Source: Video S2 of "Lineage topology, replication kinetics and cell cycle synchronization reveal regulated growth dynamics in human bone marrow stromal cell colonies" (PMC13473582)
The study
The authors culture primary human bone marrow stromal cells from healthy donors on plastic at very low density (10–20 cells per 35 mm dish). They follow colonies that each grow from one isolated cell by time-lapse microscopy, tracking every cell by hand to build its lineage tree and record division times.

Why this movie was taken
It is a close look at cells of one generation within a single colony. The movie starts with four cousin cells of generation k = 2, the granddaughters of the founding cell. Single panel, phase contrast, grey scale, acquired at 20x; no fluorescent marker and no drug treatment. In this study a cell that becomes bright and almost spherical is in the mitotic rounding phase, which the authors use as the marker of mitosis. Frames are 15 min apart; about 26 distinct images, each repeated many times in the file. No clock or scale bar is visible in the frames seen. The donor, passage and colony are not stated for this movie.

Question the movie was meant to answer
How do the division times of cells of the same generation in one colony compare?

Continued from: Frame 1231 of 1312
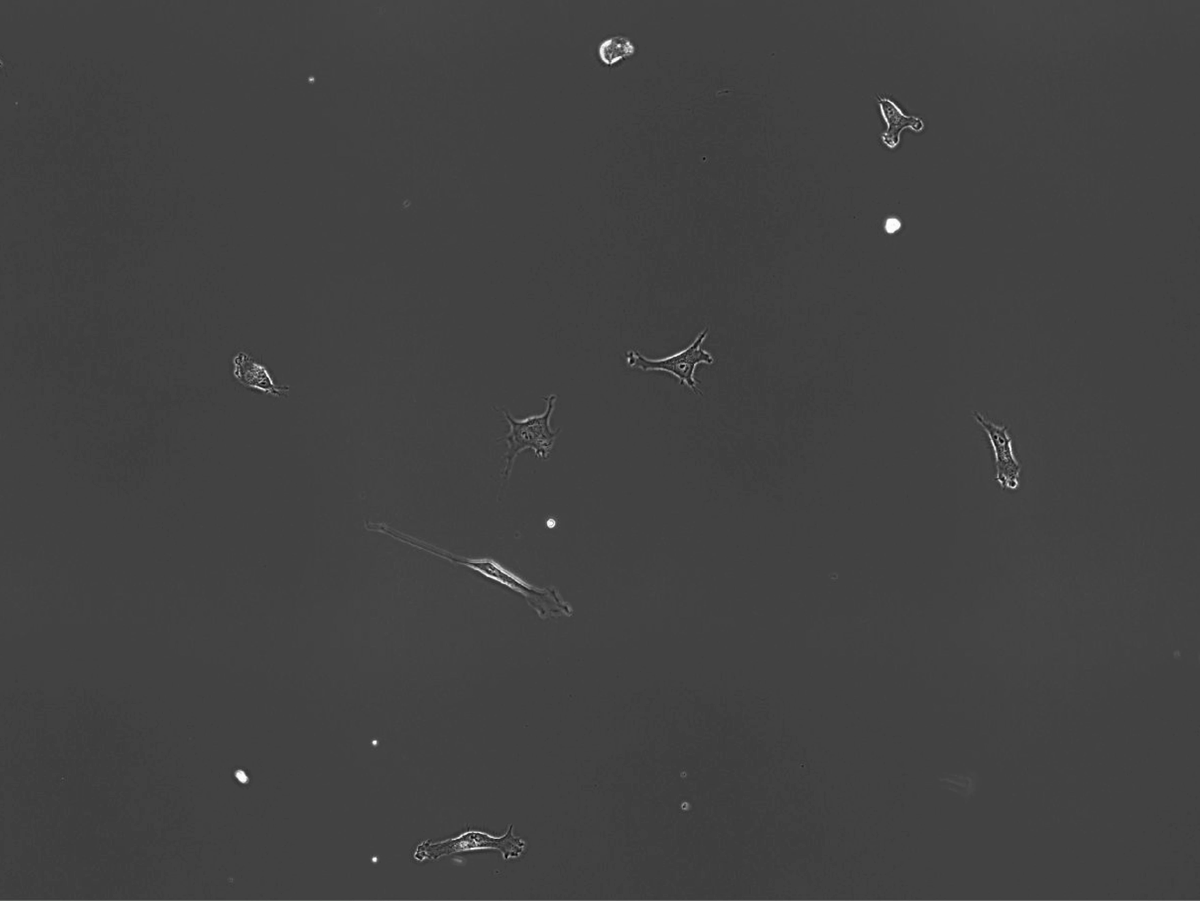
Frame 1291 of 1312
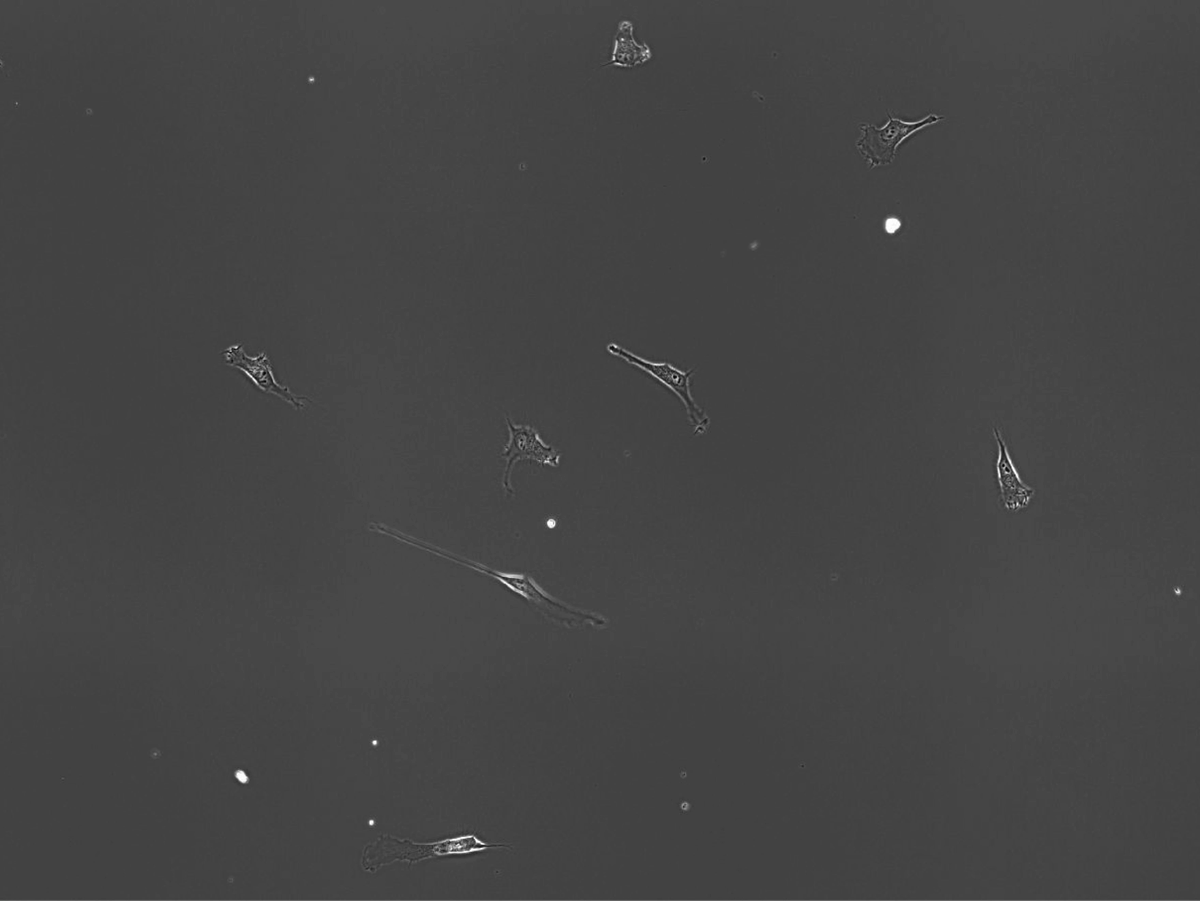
All eight generation-3 cells remain in early interphase, and over roughly one 15-min step several have settled into a clear front and rear. The lowest cell has broken its two-ended symmetry: one end has spread into a broad, very thin sheet, probably driven by branched actin, while the other has pulled in to a fine trailing fibre behind a thick body. The formerly three-lobed cell has likewise formed a wide lamella opposite one tapering tail, and the outlying spindle nearest it has a fanned front.

The longest cell is still in traction, its nucleus and narrowing front advancing from a tail tip that has not let go. The star-shaped pair differ: one has merged its arms into a spindle, while the other has lost an arm without choosing a clear front.

The bright-rimmed cell has flattened and respread, confirming contraction rather than mitosis. The second generation's near-synchronous divisions therefore remain the only ones seen.

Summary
These stromal cells alternate between crawling interphase, when actin-driven fronts and adhesive tails remodel within single 15-min steps, and brief mitosis, when they detach and round. Times count the 22 distinct images, which span 5.25 h. For the first 45 min all four cousins migrated and reshaped. The first cousin drew in its arms at 1.0 h (frame 280), cleaved at 1.5 h and had spreading daughters at 1.75 h (frame 448). The middle and bow-shaped cells were rounding at 2.0 h (frame 505) and cleaved at 2.25 and 2.5 h. The isolated cell was a sphere at 2.5 h (frame 646), cleaved at 2.75 h and had spreading daughters at 3.25 h (frame 817). It stayed rounded longest, mainly because its daughters respread late. Sisters crawled apart, and the thick links were gone by 3.75 h (frame 922). The bow-shaped cell's daughters kept fine threads toward each other until then; these no longer crossed the gap at 4.0 h. Until the end, the eight generation-3 cells migrated through unsynchronised cycles of protrusion, traction and tail release, and none rounded again.

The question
Cells of the same generation divided close together: the four cleavages fell within about 75 min, and the last three came in consecutive images. The movie answers this clearly for clock time in this colony. Because all four lines start from one founding division, the mother's cycle plus the cousin's own cycle must sum to a similar time in each. The separate cycle lengths stay unknown, because the births were not filmed. Cousin cycle lengths are also correlated in other mammalian lineages (PMC7018508), but one colony, without unrelated cells for comparison, cannot separate inheritance from shared signals or environment. Such closeness is not guaranteed: in the other colony filmed in this study, the two daughters of the founder rounded about 2.5 h apart. Generation 3 adds no division times, because none of its cells divided.

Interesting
First, the middle, bow-shaped and isolated cells cleaved 15 min apart in turn, while the first cousin led by 45 min. The order does not reveal which cells are sisters, since the bow-shaped cell is equally close to two others. Confidence is high in the order to within one step. The colony's full lineage tree, and sister versus cousin correlations across many colonies, would show whether sisters divide more alike than cousins.

Second, thick links lasted about 60 min after cleavage in three pairs and about 90 min in the middle cell's pair, whose strand was longest. Traction may matter in either direction: tension delays abscission in HeLa cells (PMC9730121) but can rupture bridges in fibroblasts recovering from suspension (PMC5823655). Confidence is moderate in the times and low in the cause, because thin threads can outlast the thick link. Faster imaging with labelled tubulin and ESCRT-III, on soft or weakly adhesive substrates, would test it.

Third, three of the four cousins cleaved within about 25 degrees of their last elongated axis, but the isolated cell cleaved nearly at a right angle to its own. In other cells, edge retraction during rounding and the interphase axis help orient the spindle (PMC4910015, PMC7521479). The isolated cell had recently turned and shed arms, so its memory may have been weaker. Confidence is low with four cells. Adhesive micropatterns with labelled chromosomes would test it.

